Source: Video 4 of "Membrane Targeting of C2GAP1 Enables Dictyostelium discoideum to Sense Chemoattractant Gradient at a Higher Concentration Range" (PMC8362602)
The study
The authors ask how C2GAP1, a protein that switches off the small GTPase Ras, is brought to the plasma membrane, and what it does in sensing of the chemoattractant cAMP.

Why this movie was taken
It compares a wild-type cell (left) with a c2gapA- cell lacking C2GAP1 (right) given a very low, uniform dose of Sp-cAMPS, a cAMP analogue (0.01 nM in the caption; 0.1 nM in one place in the text). Green is PHCrac-GFP, which binds the lipid PIP3 and so reports where it is. Red is Alexa 594 dye mixed with the stimulus, added at time 0. Cells were pretreated with 5 µM latrunculin B to remove the actin cytoskeleton. Confocal imaging; scale bars 10 µm. Each panel has its own clock (left in seconds, right in minutes, to 1.134 min); the left panel is blank by the last frame.

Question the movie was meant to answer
Does the distribution of the PIP3 reporter change after the stimulus arrives in either cell, and if so when, where and for how long?

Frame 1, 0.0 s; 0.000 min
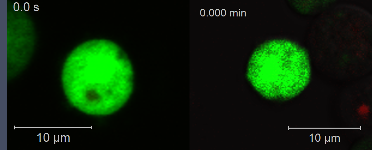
Both cells are at rest, with little PIP3 detectable at the plasma membrane. PHCrac-GFP fills the cytoplasm of each rounded cell and forms no bright rim. The most intense interior region is probably the nucleus, where this small reporter often accumulates; because it is saturated, small changes there would be missed. The darker pocket in the wild-type cell is probably a vacuole that excludes the reporter.

From other work, cAMP binds the receptor cAR1, which activates a heterotrimeric G protein and then Ras. Active Ras switches on PI3-kinase, which makes PIP3 on the inner face of the membrane, and PHCrac leaves the cytosol to bind it. RasGAPs such as C2GAP1 return Ras to its inactive state, while PTEN removes PIP3. Latrunculin B strips away actin, consistent with the smooth, round outlines, so receptor-to-lipid signalling can be followed without protrusion or actin feedback.

The test is whether a trace of uniform agonist can push this pathway over its threshold. If C2GAP1 restrains basal Ras, the cell lacking it may respond to a dose the wild-type cell ignores. The medium around both cells shows no clear Alexa signal yet, so this frame serves as the baseline; the spot in a cell neighbouring the mutant is probably internalised dye or autofluorescence.

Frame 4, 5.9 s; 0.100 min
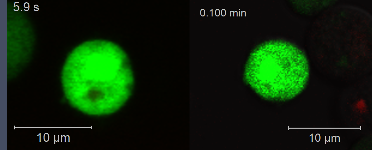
Neither cell has made a detectable PIP3 response in the first six seconds: PHCrac-GFP stays spread through the cytoplasm, with no continuous rim or membrane patch in the wild-type cell or the c2gapA- cell. The mutant's cytoplasm looks slightly less filled, but this is within frame-to-frame noise and no membrane gain accompanies it. A slight bulge on the mutant's outline, on the side away from its large neighbour, carries no reporter enrichment, so it is probably a passive shape change and not PIP3-driven protrusion.

In other work, a saturating cAMP dose brings PHCrac to the membrane within about 5 to 10 seconds. At this trace dose, few receptors would be occupied, so Ras and PI3-kinase activity may build slowly or stay below threshold. There is still no clear Alexa signal in the medium around either cell, so the stimulus may not have arrived fully. The silence therefore does not yet separate the genotypes.

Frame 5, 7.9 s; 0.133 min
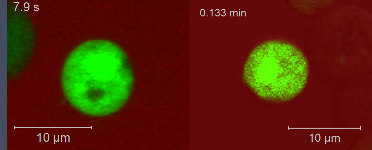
The stimulus has now reached both cells, but neither has yet converted it into detectable PIP3. Alexa 594 appears throughout the medium around the wild-type and c2gapA- cells with no obvious gradient, so the agonist should now surround each cell evenly. PHCrac-GFP remains cytoplasmic in both, without a bright rim, patch or matching cytosolic loss. The mutant's changed tint is probably dye signal overlaid on the reporter, since its weakly labelled neighbours take it on too; it is not evidence of translocation. The dye around the mutant is displayed as a flat, noise-free level, so it marks arrival there but not concentration.

Delivery between 5.9 and 7.9 s means the earlier silence was essentially prestimulus baseline, and the response should be timed from about here, although the dose each cell feels may still be rising. In other work, even high-affinity cAR1 binds cAMP at 3.5 to 30 nM [PMC8369479], so probably far fewer than one percent of receptors are occupied. With at most about two seconds of exposure, the cascade from receptor through Ras and PI3-kinase may not have built enough PIP3, so the genotypes still cannot be separated.

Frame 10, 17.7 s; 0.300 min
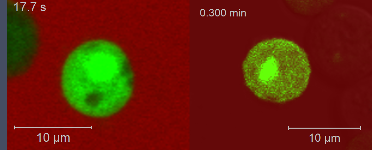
The c2gapA- cell has converted the trace stimulus into a brief burst of PIP3, while the wild-type cell has stayed silent. In the mutant, the cytoplasm begins to lose PHCrac-GFP by about 10 s, a rim appears at 12 s and is clearest at about 14 s, when roughly 60% of the cytosolic signal has gone; the rim weakens at 16 s and is nearly gone by 18 s as the reporter refills the cytoplasm. The rim runs around the whole perimeter, as expected for uniform agonist, though its brightest parts are about twice its weakest. The dim neighbour above it, presumably also c2gapA-, loses cytosolic reporter at 12–14 s and recovers by 18 s, so the response is not confined to one cell. The wild-type cell and the part of its neighbour in view lose no more than a few percent.

The mutant's bright nuclear region also shrinks and only partly recovers, probably because nuclear reporter exchanges with the depleted cytosol. The cell's outline is at least 5% wider during the burst, so a focus or shape change may contribute.

Without C2GAP1, a few occupied receptors probably push Ras and PI3-kinase over threshold. Flow from adding the solution is an unlikely trigger, since latrunculin-treated cells do not respond to shear [PMC8415421]. PIP3 falls although the dye remains, suggesting adaptation; in other work DdNF1 is proposed to end the first Ras burst quickly [PMC9630474], and PTEN would clear the lipid.

Dye around the wild-type cell levels off only by roughly 12–16 s, so a late response remains possible there.

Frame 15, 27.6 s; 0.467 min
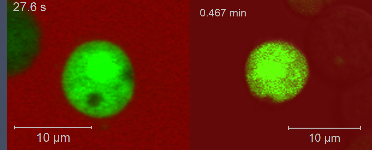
The c2gapA- cell has finished its first PIP3 burst and returned PHCrac-GFP to the cytosol, while the wild-type cell still shows no response. In the mutant, the last traces of rim disappear by about 20-22 s. The cytoplasm and nuclear region keep brightening until about 26 s, then change little, so release and redistribution take longer than the few seconds of rim assembly. The edge is now dimmer than the interior, so PIP3 has dropped below what the reporter can detect.

The dye remains and Sp-cAMPS resists breakdown, so agonist loss is unlikely to explain the decline, although the mutant's dye display is at its ceiling and could hide a partial fall. Ras inactivation and PTEN activity are more likely. C2GAP1 is therefore not essential for ending this burst. The cell's outline, wider during the burst, returns to its starting size, so a focus or shape change may have accompanied the response and may exaggerate the refill. Its new shallow notch carries no reporter enrichment.

The wild-type cell has stayed silent for more than 10 s after its dye levelled off, making a merely delayed response less likely.

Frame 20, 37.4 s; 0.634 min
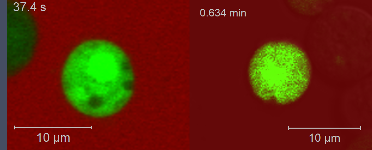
Both cells hold their state over these ten seconds: the c2gapA- cell stays adapted after its single PIP3 burst, and the wild-type cell remains silent. In the mutant, PHCrac-GFP stays in the cytoplasm and nuclear region, and no rim or patch re-forms. Small brightness shifts match the flicker between frames. Because the dye persists, whatever ended the burst is still holding PIP3 below detection about 20 s after the rim was clearest. Other RasGAPs together with PTEN could do this without C2GAP1, though Ras activity is not measured here. In other work, a later PIP3 phase can follow stronger stimulation, so the remaining time still matters.

The wild-type cell gains a second reporter-free pocket at its edge from about 33–35 s, probably a vacuole filling or moving into focus, possibly part of the contractile vacuole system. The mutant's notch persists and narrows into a cleft; it could be a membrane fold or a vacuole at the surface. Neither feature carries reporter enrichment, so neither indicates PIP3 signalling.

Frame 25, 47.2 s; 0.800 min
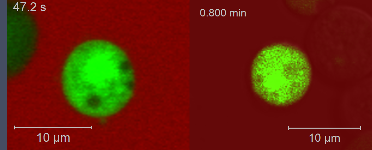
Neither cell starts a new PIP3 response, so the c2gapA- cell stays adapted and the wild-type cell stays silent. PHCrac-GFP remains inside both, with no rim or patch. The mutant's single burst now lies more than 30 s in the past while the dye remains. That does not exclude a second PIP3 phase: in the companion 10 µM movie, the c2gapA- cell began its second phase only about 70 s after the dye reached it. For now, Ras and PI3-kinase output is probably too low for the reporter to detect.

What changes is internal arrangement. The mutant's cleft shallows from about 39 s and is gone by 45 s, its nuclear region shifts toward that side, and a dim pocket appears on the nucleus's other side from about 41–43 s. The whole cell also drifts slightly and its outline narrows, so it is probably rolling or moving through focus; a surface vacuole emptying could also close the cleft. In the wild-type cell, the edge pocket beside the nucleus darkens, probably a vacuole. A faint speck outside the cell, near its deep vacuole, brightens at about 41 s and again at 45–47 s. It has flickered at the same place before, so it is probably debris or a fine tether passing through focus, and the adjacent membrane gains no reporter.

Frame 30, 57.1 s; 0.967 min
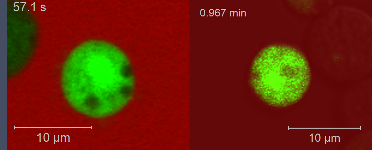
Neither cell restarts PIP3 signalling: the c2gapA- cell stays adapted more than 40 s after its rim peaked, and the wild-type cell is still silent. PHCrac-GFP stays in the cytoplasm and nuclear region of both, with no rim or patch, while the dye remains and even rises by about a tenth around the wild-type cell. This further weakens the case for a late wild-type response. It says less about a second mutant phase, which in the companion 10 µM movie began about 70 s after dye arrival, later than this moment.

The clearest visible change is in the wild-type cell's vacuoles. Its two pockets beneath the membrane become darker and better defined, especially the second from about 53 s. They exclude the reporter and show little Alexa signal, so they are probably not cups open to the medium or freshly swallowed fluid. Contractile vacuoles collecting water from the cytosol fit better, although drift into focus could also sharpen them; neither visibly discharges. The nuclear region also changes outline, probably by rotation or drift.

The mutant's dim pocket fades and returns between frames, so it shows no clear trend. Its bright nuclear region is smaller than at 39 s although no rim has formed, which points to a change of focus. The speck outside the wild-type cell fades after about 49 s, without any membrane response.

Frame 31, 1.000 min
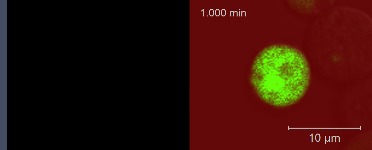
The c2gapA- cell stays adapted at one minute, about 46 s after its PIP3 rim was clearest. PHCrac-GFP still fills the cytoplasm and nuclear region with no rim or patch, and the dye remains around the cell. The dim pocket beside the nucleus is still there and looks slightly clearer, but that is within its earlier flicker and is probably a vacuole or a small focus change.

The wild-type recording has ended, so the blank panel says nothing about that cell's fate or PIP3. Its silence is established only to about 57 s, some 40 s after its dye levelled off. That window is well beyond the few seconds the mutant needed, so a delayed wild-type response of the same kind is unlikely. In the companion movie, a wild-type cell given 10 µM built a full rim 4–6 s after its dye arrived, so wild-type cells under this treatment can respond, though this particular cell was not tested. The contrast fits C2GAP1 raising the threshold for Ras activation. It rests on one full cell per genotype, with a partly visible neighbour in each field behaving the same way.

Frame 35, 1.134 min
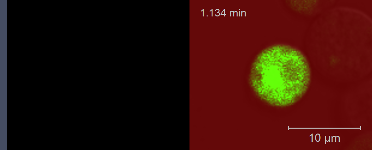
The c2gapA- cell ends the recording still adapted: at 68 s, about 54 s after its PIP3 rim was clearest, PHCrac-GFP remains in the cytoplasm and nuclear region, and the membrane gains no rim or patch. The dye remains around the cell, though its display is at a ceiling and cannot show whether the level is steady. Within this window the stimulus produced one transient burst and no detectable second phase; other RasGAPs and PTEN probably hold PIP3 below detection.

Only the interior shifts. The bright nuclear region becomes taller over the last few seconds, and a reporter-poor spot persists between it and the nearest edge. The cell's outline is now about 5% narrower than at rest, so rotation or focus drift probably explains the first, and a vacuole the second; the dim pocket on the nucleus's other side still flickers.

The movie therefore shows a brief, cell-wide response at about 12–16 s in the mutant and none in the wild-type cell up to 57 s. This fits C2GAP1 setting the sensitivity threshold, and shows that it is not needed to end the first burst. It does not test long-term shut-off: cells lacking C2GAP1 fail to stay adapted at high dose [PMC9630474], and the 10 µM mutant in the companion movie began its second phase about 70 s after dye arrival, whereas this recording stops about 60 s after.

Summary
In Dictyostelium, cAMP or its analogue binds cAR1, a G protein activates Ras, and Ras drives PI3-kinase to make PIP3, which recruits PHCrac-GFP from the cytosol. C2GAP1 and other RasGAPs switch Ras off, and PTEN removes PIP3. That scheme comes from other work; this movie reports only PIP3.

Both cells began with cytoplasmic reporter and no rim. Dye reached them between 5.9 and 7.9 s, still rising around the wild-type cell until about 12–16 s; around the mutant its display is at a ceiling and shows arrival only. The c2gapA- cell began losing cytosolic reporter by about 10 s. A rim around its whole perimeter appeared at 12 s, was clearest near 14 s with about 60% of the cytosolic signal gone, weakened at 16 s and disappeared by 20–22 s; the interior refilled until about 26 s. A dim neighbour in the mutant field emptied and refilled its cytosol at nearly the same time. No second phase followed up to 68 s. The wild-type cell and its partly visible neighbour made no detectable response up to 57 s. Without C2GAP1, a few occupied receptors probably pushed Ras over threshold, and other RasGAPs, perhaps DdNF1 [PMC9630474], with PTEN probably ended the burst.

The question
The movie clearly answers what these two cells did. In the c2gapA- cell, PHCrac-GFP moved to the entire membrane about 4–6 s after dye arrival, stayed there roughly 6–8 s, then returned to the cytosol; frames at 12–16 s show the rim, those at 18–26 s its loss, and later ones no second response. The wild-type cell's reporter showed no membrane recruitment through 57.1 s, and the blank panel afterward is uninformative.

It answers only partly why they differ. The companion 10 µM movie shows that a wild-type cell can respond under this treatment, and other work finds c2gapA- cells to have higher basal Ras activity and greater sensitivity [PMC9630474]. Flow from the addition is an unlikely trigger, because latrunculin-treated cells do not respond to shear [PMC8415421]. Still, there is one full cell per genotype, no buffer-only control and no Ras readout, so C2GAP1's threshold-setting role is supported but unproven here. Long-term adaptation is untested: the 10 µM c2gapA- cell began a lasting second phase about 70 s after dye arrival, and this recording stops about 60 s after.

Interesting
First, the mutant's burst at this trace dose resembles the wild-type response to 10 µM in the companion movie: each shows cytosolic loss, then a rim 4–6 s after dye arrival and a peak 6–8 s after, with about 60% and 68% cytosolic loss. Stronger stimuli usually give faster PIP3 peaks [PMC9630474], so near-equal speed suggests an all-or-none, excitable burst once Ras crosses threshold, or an effective dose higher than labelled. Confidence is low to moderate. A dose series on many mutant cells, with buffer alone, would show whether size and delay are graded or all-or-none.

Second, the mutant's nuclear signal shrank during the burst and refilled until about 26 s, after the rim had gone. Nuclear reporter may exchange with depleted cytosol, so the nucleus could act as a reservoir that distorts cytosolic measurements. Confidence is low to moderate, because the signal is saturated and the same region shrank again after 45 s, without a rim, as the cell drifted. Unsaturated z-stacks with a nuclear marker, and photobleaching the nucleus, would test it.

Third, the wild-type cell's reporter-poor pockets beneath the membrane appeared or darkened from about 33 s to 57 s. They could be contractile vacuoles filling, perhaps slowed in discharge by latrunculin. Confidence is low to moderate, as drift could sharpen them. Dajumin-GFP or a similar vacuole marker, z-stacks and unstimulated or drug-free controls would distinguish these.

